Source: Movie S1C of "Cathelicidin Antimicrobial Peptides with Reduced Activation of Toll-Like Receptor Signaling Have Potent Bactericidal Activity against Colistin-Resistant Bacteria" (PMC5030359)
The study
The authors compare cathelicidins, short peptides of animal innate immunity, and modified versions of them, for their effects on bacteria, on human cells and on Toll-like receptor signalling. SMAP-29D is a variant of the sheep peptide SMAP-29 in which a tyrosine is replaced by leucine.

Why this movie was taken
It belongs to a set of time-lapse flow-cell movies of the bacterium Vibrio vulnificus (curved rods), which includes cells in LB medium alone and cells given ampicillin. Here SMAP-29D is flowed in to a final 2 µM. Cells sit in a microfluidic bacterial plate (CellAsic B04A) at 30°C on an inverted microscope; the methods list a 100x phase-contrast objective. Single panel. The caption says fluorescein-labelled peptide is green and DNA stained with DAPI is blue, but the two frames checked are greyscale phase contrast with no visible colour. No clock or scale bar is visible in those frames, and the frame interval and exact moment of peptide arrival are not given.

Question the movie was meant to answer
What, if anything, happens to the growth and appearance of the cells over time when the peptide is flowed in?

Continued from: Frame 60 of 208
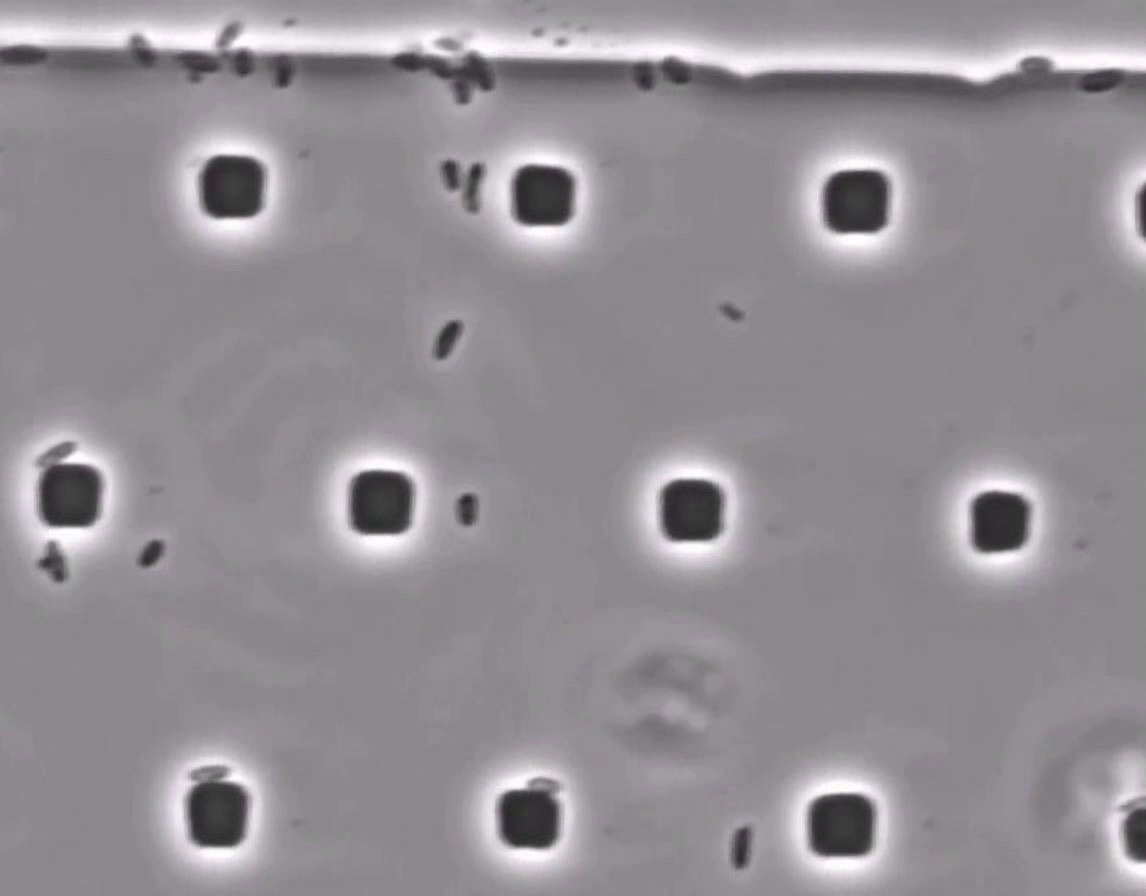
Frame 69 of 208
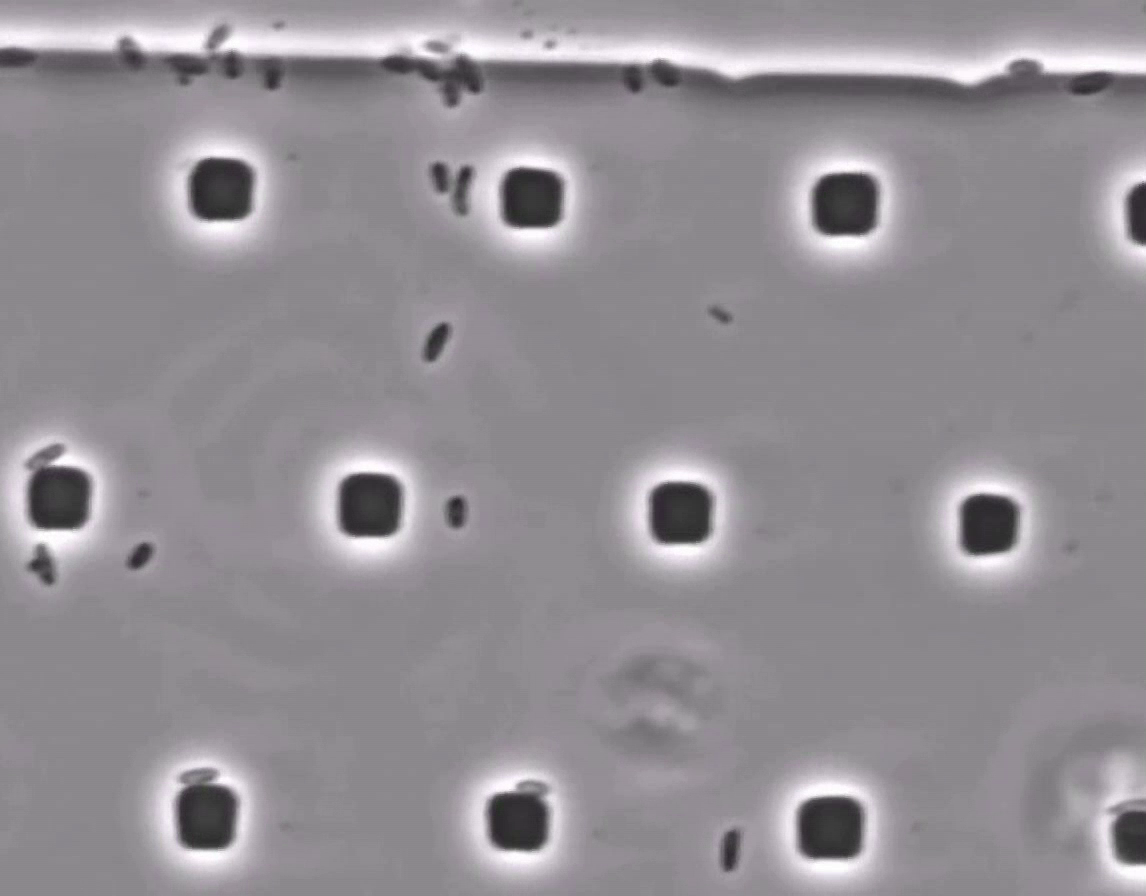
The bacteria did not visibly change over this interval. Every rod that can be followed in the open keeps its length and phase-dark interior, none constricts or divides, and the lobed cell below the left-hand post keeps its shape. The paler patches in the pair beside the upper post and in the short cell next to the middle-row post neither spread nor fade beyond small frame-to-frame flicker.

A third of the movie has now passed without a visible division, and the isolated cells are as still as the crowded ones at the chamber edge, so local crowding is unlikely to be what holds them back. Whatever stopped growth seems to act on the whole population, as dissolved SMAP-29D would, but so would a shared lag or a short frame interval. The walls still hold the rod shape and most of the dense contents stay inside, which continues to argue against gross lysis but not against small, lethal membrane lesions.

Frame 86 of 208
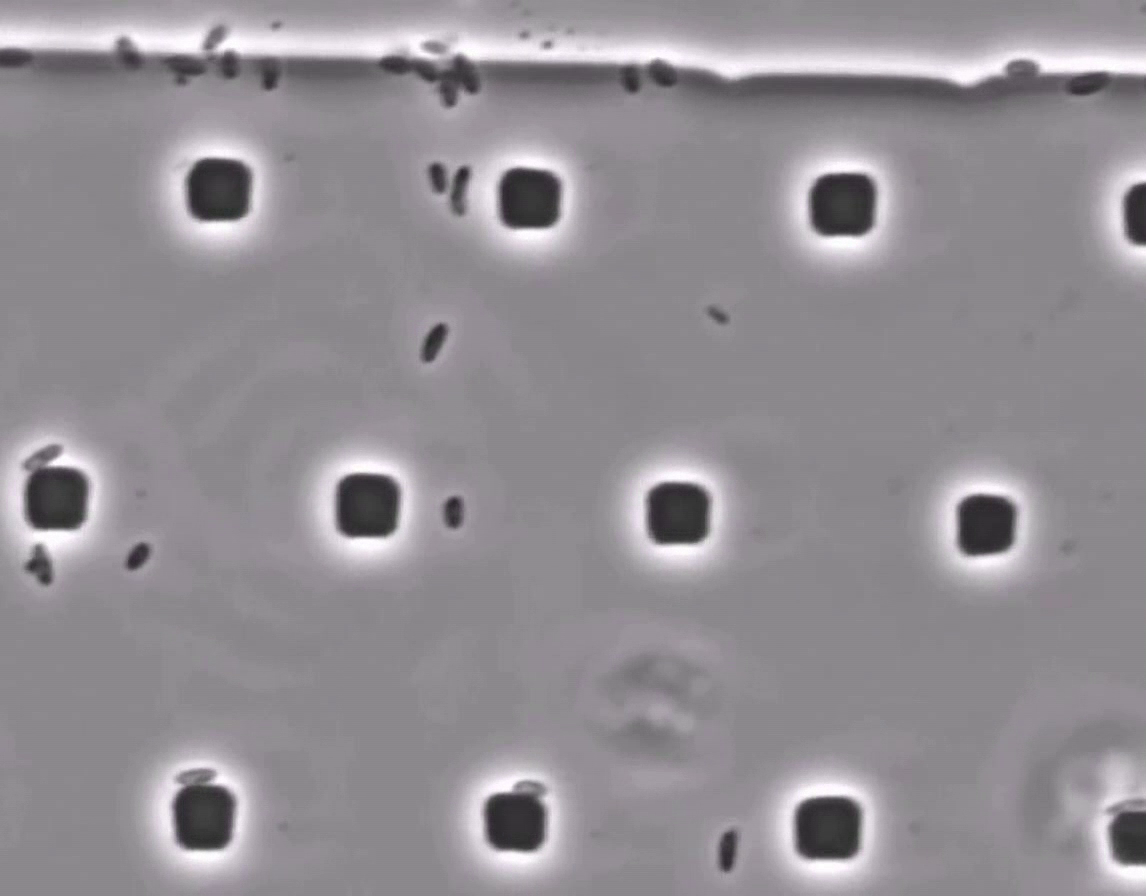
The bacteria continue to lose a little length rather than gain any. Over this interval the change is at most about 2%, but the isolated rods are now roughly 4 to 6% shorter than at the start, with no exception among those that can be followed. The lobed cell is no larger, none of the rods constricts, and the paler patches vary only within frame-to-frame flicker.

The uniformity is informative: no cell has begun to elongate ahead of its neighbours. Cells leaving lag, or recovering from sublethal membrane damage, usually restart at different times. Their absence at about 40% of the movie leans toward a lasting, population-wide arrest, as SMAP-29D could cause, though the sample is small and the frame interval unknown.

The comparison with blocked wall synthesis is sharp. In the companion ampicillin movie, cells bulge at the side within several frames and then balloon, because they go on growing without a sound wall. Here the side lobes appeared early and stopped, while the cell bodies shrink slightly, so the envelope was breached in cells whose growth is off.

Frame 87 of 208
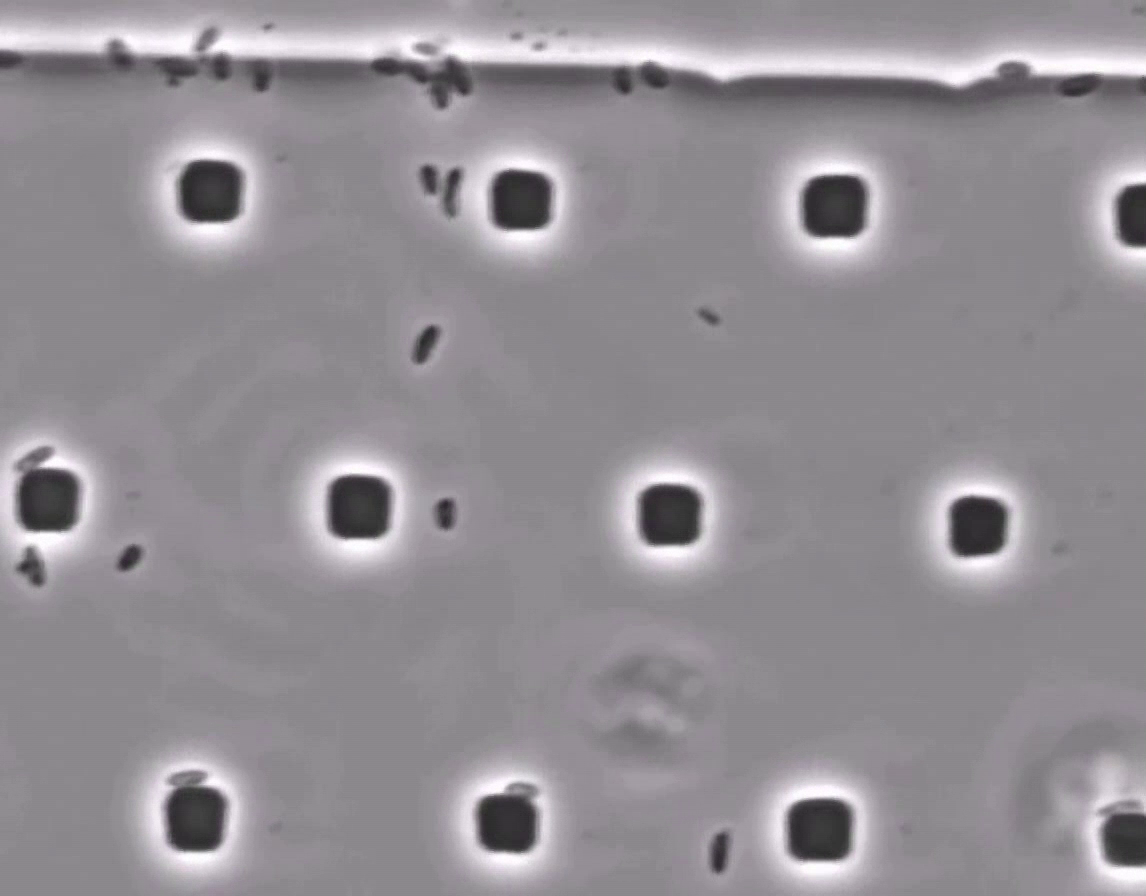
The bacteria did not visibly change in this single step. The pair beside the upper post, the isolated rod below them and the short cell by the middle-row post keep their outline, none divides or bursts, and the lobed cell is no larger. All of them move with the posts, so the cells are still held in place and only the stage has shifted.

The interiors of several separate rods look slightly patchier at the same moment as that shift. Cytoplasm in independent cells is unlikely to clump in one step, so this small extra patchiness is probably focus or compression. It sits on top of a larger unevenness in the short cell and the rod against the lower left post that developed between about frames 20 and 50 and has lasted since. That lasting part still fits condensed or partly lost cytoplasm, alongside the slight shortening of the free rods.

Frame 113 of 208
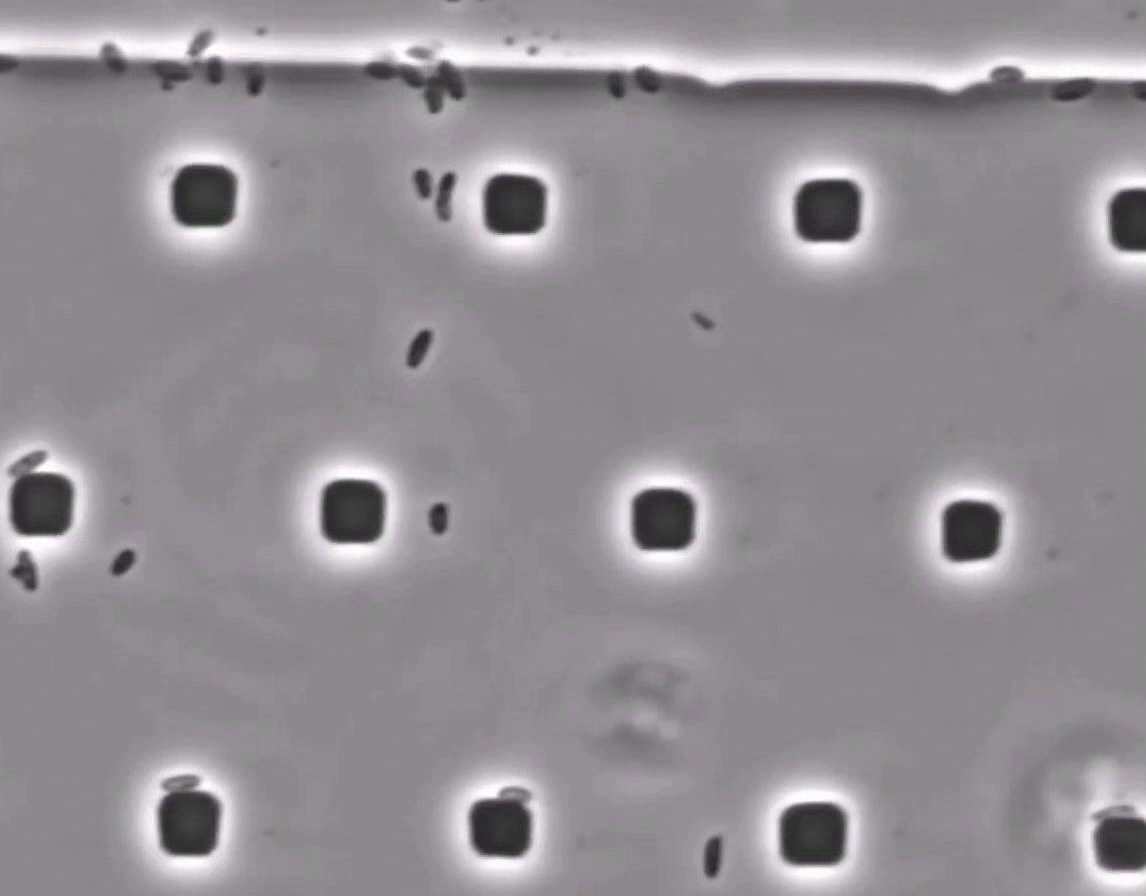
The bacteria did not visibly grow or fail over this interval. The isolated rod below the pair and the short cell by the middle-row post keep the slightly reduced length they had at frame 87. None constricts or divides, and the lobed cell neither bulges further nor bursts. Their interiors remain phase-dark, so the envelopes still hold most of the protein and ribosomes.

The short middle-row cell and the rods against two other posts look more even inside in the last frame, all at once. Cells that show no growth are unlikely to rebuild lost cytoplasm in one step, so this is probably focus or compression. It shows how much of the apparent texture can come from imaging, but it does not undo the unevenness that lasted through most of the interval.

With just over half the movie gone, no cell has escaped the standstill. A lasting arrest without gross lysis remains the best reading, with two blebbed cells and slight shrinkage pointing to a leaky envelope if SMAP-29D is the cause; phase contrast shows neither the peptide nor membrane potential.

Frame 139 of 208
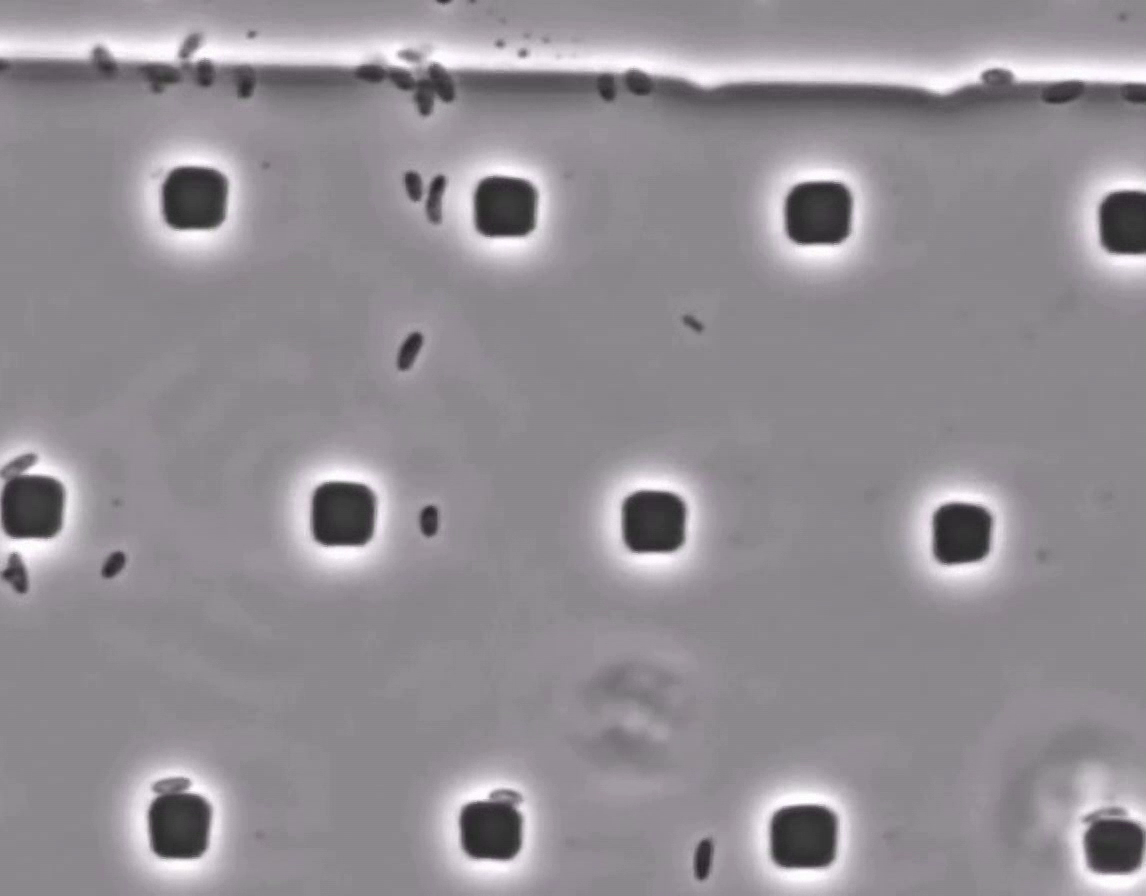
The bacteria did not visibly change over this interval. The isolated rod below the pair and the short cell by the middle-row post keep their length and phase-dark interiors, and none divides. The lobed cell keeps its shape as far as it can be followed, its lobe now touching the edge of the field. The rods against the posts, briefly more even at the last note, are uneven again, so that evening was an imaging effect and the patchiness is the lasting state.

Two-thirds of the way through, the rods also keep their places and angles relative to their neighbours. V. vulnificus swims with a polar flagellum (PMC6692518), which in vibrios is driven by the sodium gradient across the inner membrane (PMC10374538). Stillness would therefore fit a peptide-depolarised membrane, but surface attachment or confinement would hold live cells just as firmly. Nor have the cells started to autolyse: their walls still contain dense contents. If SMAP-29D has killed them, it has done so without visible wall breakdown beyond the two early side lobes.

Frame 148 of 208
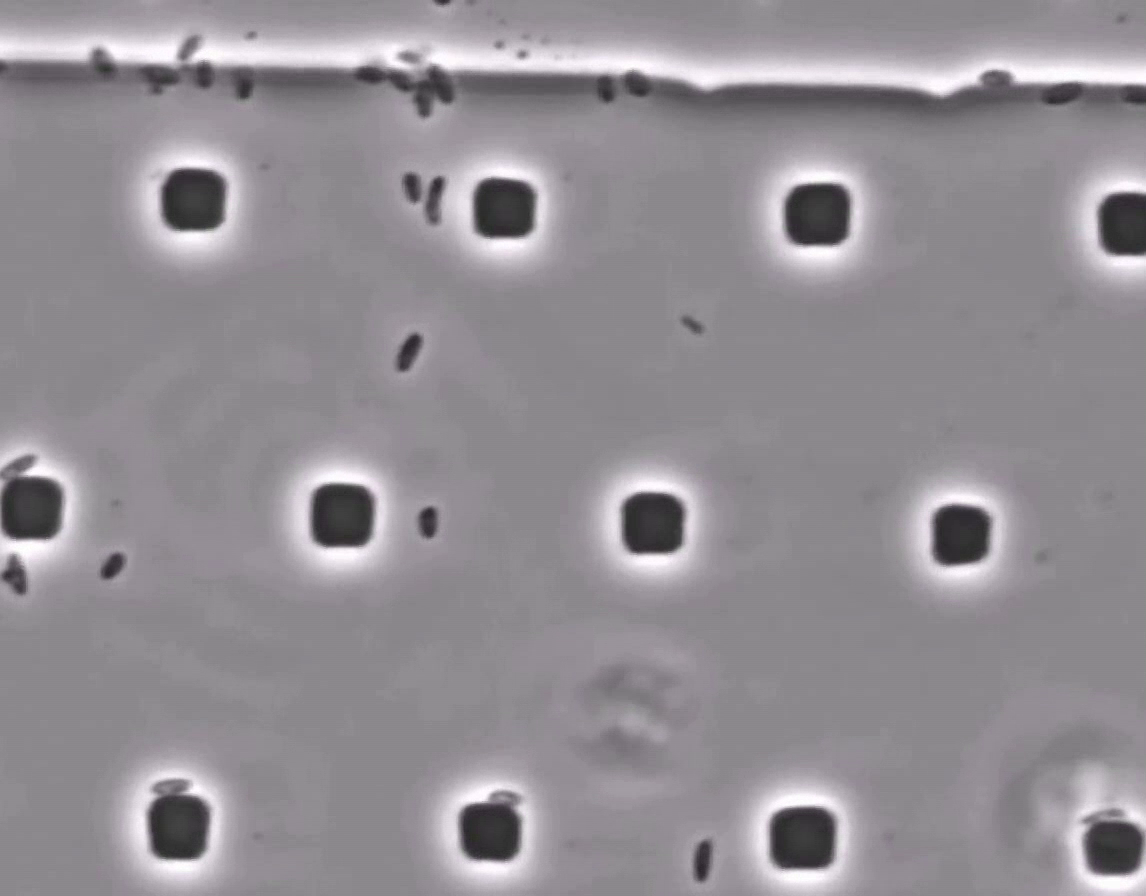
The bacteria still show no growth. The isolated rod below the pair and the short middle-row cell keep their length and phase-dark contents, and none divides or bursts. The lobe on the cell below the left-hand post is now being cut by the edge of the field, so its size can no longer be judged; the knob on the chamber-edge rod is still visible and unchanged. The short cell looks slightly patchier than at the last note, by no more than earlier flicker.

A small dark body appears in the open above a middle-row post for three frames, without moving, and then is gone, while every established rod stays in place. The frames repeat in groups of about three, so it was probably caught in a single exposure. It is too small and brief to identify as a cell or debris, but it suggests that loose material can still pass through the chamber. The resident rods are therefore probably attached or confined, so their stillness says little about whether SMAP-29D has de-energized their membranes. The missing growth remains the stronger sign of arrest.

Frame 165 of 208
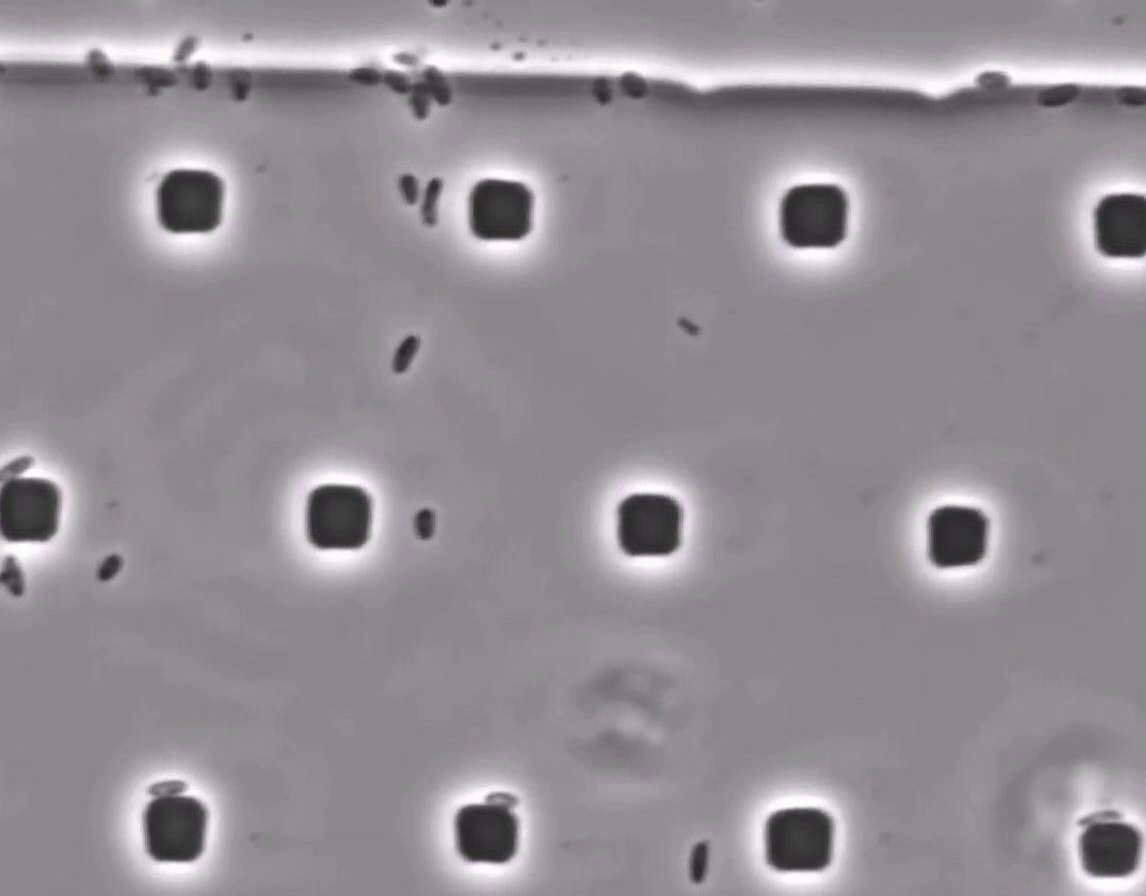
The bacteria are still shortening very slowly. The isolated rods in the open lose about another 1 to 4% over this interval, while the posts do not change size and a small, thin, pale body in the open, to the right of the isolated rod, does not shorten. The rods remain phase-dark and none constricts or bursts. Loss of water and small solutes from cells that no longer maintain turgor could account for this without any sudden release of protein.

The pale body lies outside any post's halo. It could be a cell that lost its dense contents before the movie began, a cell slightly out of focus, or debris; it neither fades nor darkens, so it is not evidence of ongoing leakage. The lobed cell is now partly outside the field and can no longer be followed.

With about four-fifths of the movie gone, the surviving picture is cells that add no envelope, shrink slightly and keep their walls and most of their macromolecules. That fits lasting arrest by SMAP-29D without gross lysis, but cannot distinguish killing from reversible inhibition.

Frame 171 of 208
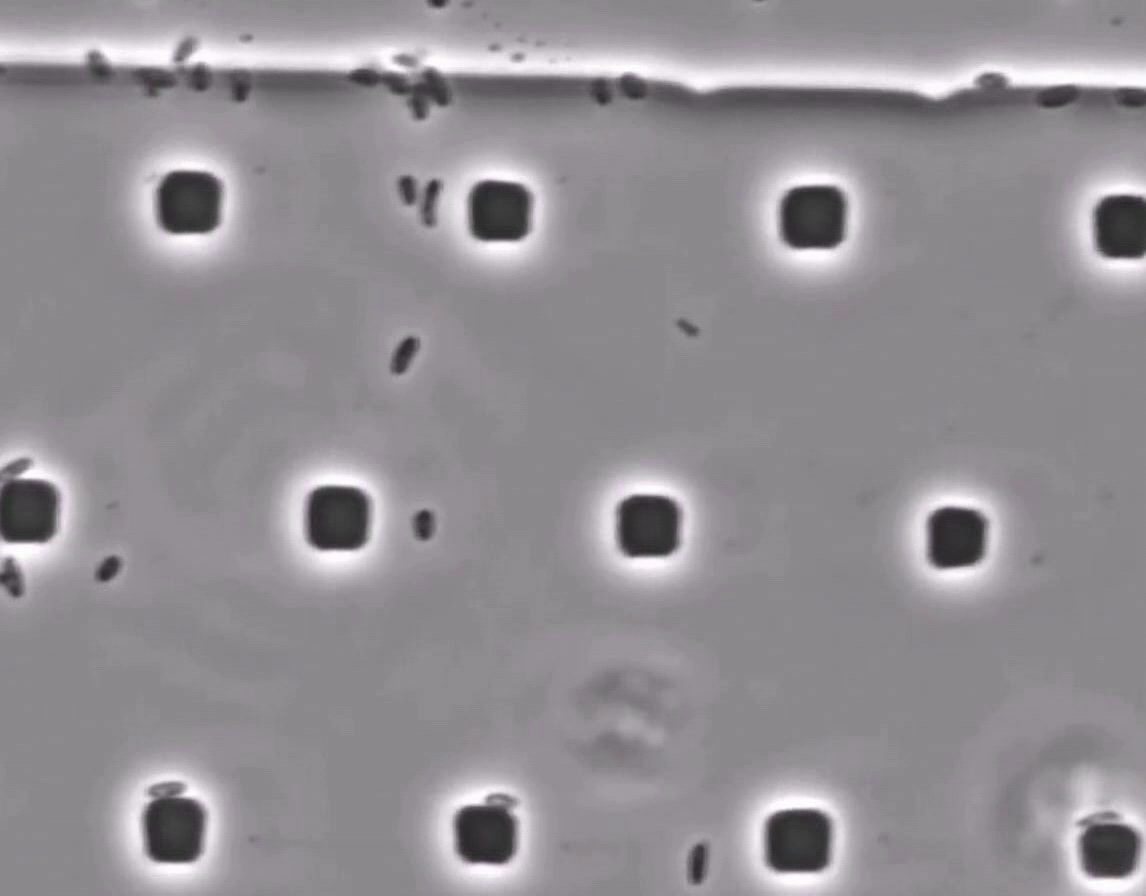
The bacteria did not visibly change over these six frame steps. The pair beside the upper post, the isolated rod below them and the short middle-row cell keep their phase-dark contents, and none divides or bursts. The small pale body in the open neither fades nor darkens, and the slight change in the other cells' mottling is no more than flicker. The field edge now cuts into the lobed cell.

Compared with the start of the movie, however, the isolated rods are about 7 to 9% shorter. That is the kind of change expected if the inner membrane has been opened to ions: turgor falls and the stretched wall relaxes. In other work, E. coli attacked by the cathelicidin LL-37 stops growing and shrinks as its membranes become permeable (PMC5509375), and Vibrio cholerae shortens by 10 to 20% under a related peptide (PMC6737244). Here most of the loss came gradually, after the side lobes appeared, so leaky, depolarised cells are now favoured over intact but inactive ones, without proof from a membrane dye.

